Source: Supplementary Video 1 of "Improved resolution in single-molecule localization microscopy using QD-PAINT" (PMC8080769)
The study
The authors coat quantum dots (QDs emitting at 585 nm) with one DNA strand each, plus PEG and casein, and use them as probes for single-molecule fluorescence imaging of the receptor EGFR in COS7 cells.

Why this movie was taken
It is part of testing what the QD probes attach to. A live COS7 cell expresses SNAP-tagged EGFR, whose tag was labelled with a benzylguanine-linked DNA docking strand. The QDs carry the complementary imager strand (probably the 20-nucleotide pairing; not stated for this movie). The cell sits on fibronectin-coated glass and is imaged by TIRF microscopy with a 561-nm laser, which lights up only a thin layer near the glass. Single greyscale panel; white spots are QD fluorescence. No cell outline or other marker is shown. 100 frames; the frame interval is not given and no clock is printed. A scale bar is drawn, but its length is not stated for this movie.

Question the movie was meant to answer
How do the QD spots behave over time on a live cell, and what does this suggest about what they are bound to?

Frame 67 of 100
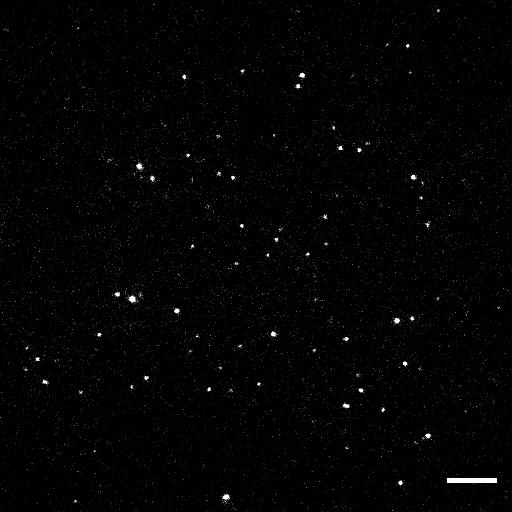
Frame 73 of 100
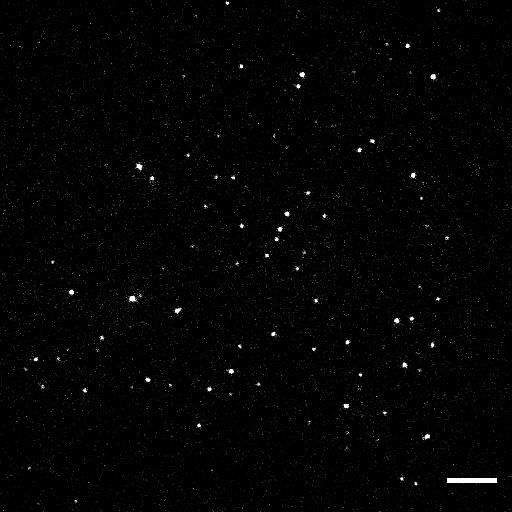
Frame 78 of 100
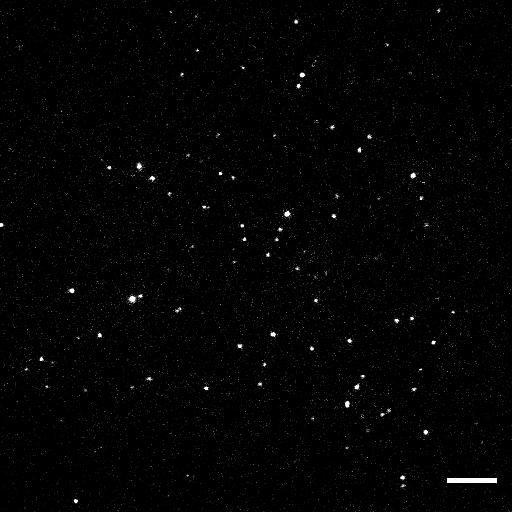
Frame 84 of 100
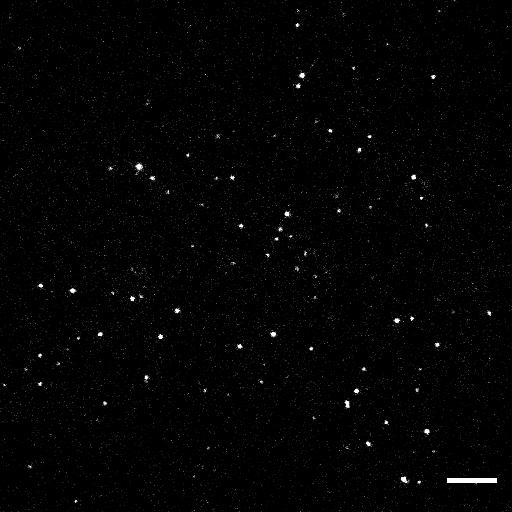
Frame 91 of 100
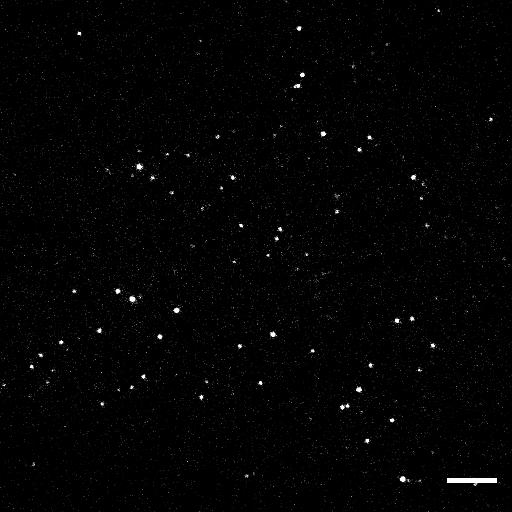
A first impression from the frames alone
A second emitter joins an occupied site and the close pair reorients without separating. Seen: the single spot becomes elongated sideways around frames 67–74, elongated in the perpendicular sense in 77–85, tilted in 88, and two resolved side-by-side spots about 0.1 bar apart in 91–100. The pair stays together for over thirty frames while its axis turns, and one member holds position more firmly than the other. Note 18 mentions only that one of two touching QDs shifts. Inference: two receptors sharing a confinement zone, a mobile one circling a trapped one, or two QDs on one flexible tether. Independent free walkers would more likely drift apart over this time.

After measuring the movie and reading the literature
Wandering receptor dot drifts beside a stationary one
At one site on one live cell, two glowing dots that probably mark EGFR stay within about 0.6 micrometres for 34 frames while one stands still and the other wanders, and this can be explained by a slow walker that happened to be nearby, although a wide shared zone cannot be ruled out.

What cannot be tested comes first. This is one site in one cell, in one colour, with no known frame interval and no second live movie. A wide shared zone, about 0.6 µm in radius, would escape the main test: simulated walkers in such a zone are detected in only 5-11% of runs, although zones of 0.3-0.4 µm are always detected.

The picture itself is real. From frame 67 to 100 two emitters fit better than one round spot in 34 of 34 frames and better than one smeared spot in 30 of 34. A strict test is passed in 91% of these frames but in 1.3% of 232 isolated-spot images. A dark gap is visible in 10 frames. One dot is immobile to about 0.2 pixel; the other moves from the left to above to lower left. In the fixed-cell movie none of 137 close pairs turned as far.

Two details of the description change. Two emitters are already preferred from about frame 45, and the stationary position was dark in frames 1-17 and continuously bright only from 40. A lone dot of similar mobility roamed there earlier. That the roamer came first is inference.

The partnership is not supported. The separation grows from 2.5 to about 5-6 pixels, too wide for a dimer or DNA tether if the bar is 5 µm. The axis swings and returns, so nothing circles. Free walkers with the roamer's own steps stay this close in 14-31% of runs and turn as much in about half. Other dots stay equally close to a phantom partner in 46% of windows. The growing separation suits free walkers (29-33%) better than walkers confined at 6.3 pixels (0.7-4.6%), and close pairs are not in excess.

Some numbers go the other way. With the step size from frames 1-37, free walkers stay in only 9-12% of runs; followed from frame 45, in 2-14%. I therefore put chance at about 65% and a wide zone at about 25%.

The paper uses the movie only to say the dots are mostly mobile. Figs 1-3 and the supplement text show no pair analysis; the supplement images could not be displayed. Mobile and immobile EGFR are well documented, and the nearest opened work warns that single-colour dots cannot separate nearness from interaction.

Verdict: a genuine close pair, probably a slow dot wandering beside a stationary one by chance.

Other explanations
1. Shared wide confinement zone, radius about 0.6 µm (about 25%). For: 56-frame stay of 2-14%, 34-frame stay of 9-12% with the early step size, and MSD falling after lag 12 (few independent lags). Against: rising separation (0.7-4.6% of confined runs), no excess of pairs. A tight zone of 0.4 µm or less centred on the fixed dot cannot hold the observed 6.3 px.
2. Different QDs swapping through the site (about 7%). The roamer is continuous in 67-100 except for steps of 3.2, 2.5 and 2.2 px at 89-91, and identity before 67 is not established.
3. Dimer or two QDs on one tether (about 2%). Against: if the bar is 5 µm, 0.5-0.6 µm is far beyond a dimer or a 90-nt imager strand (reach under 0.1 µm is established knowledge). Steps are weakly correlated (0.31 in x, 0.13 in y), neither decisive.
4. One QD blurred by motion (about 1%). Against: dip in 10 of 34 frames, elongated model loses in 30 of 34.
5. Drift or compression artefact: excluded by the fixed partner, about 1 px total drift and 137 fixed-cell pairs.

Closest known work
Nearest opened: PMC3661486 (passages), multi-colour QD-EGF tracking on A431 cells. Same: pairs of QD-labelled EGFR, with dimers recognised by correlated motion; it warns that single-colour tracking cannot tell proximity from interaction. Differs: ligand-bound, fast, spectrally separated. What is left as new is only this one example, a roaming dot beside a stationary one in the single-colour SNAP-EGFR movie.
PMC4648588 (passages): SNAP-EGFR free, confined and immobile states, with aggregation in clathrin-coated pits; dyes, second-scale.
PMC10170156 (passages): mobile, confined and immobile EGFR; tetraspanin nanodomains.
PMC6307816 (passages): COS7 SNAP-EGFR co-immobilisation, in which a bound partner stops; here the roamer does not stop.
PMC3210321 (Low-Nam 2011): could not be opened, title only, ErbB1 dimerisation and domain co-confinement.

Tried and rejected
A check printed nothing and a check crashed; both were rerun. The stay probabilities for frames 45-66 within 2.75 px (0.2-1%) go against chance at face value but are not used: the actual maximum was 4.4 px and labels swap when the spots overlap. A first pair-excess test used all detections, including noise; it was redone with tracks of at least 10 detections. Amplitude as an identity label was rejected (clipping, blinking). Not possible here: two colours, EGF or inhibitor, frame interval, second live cell.

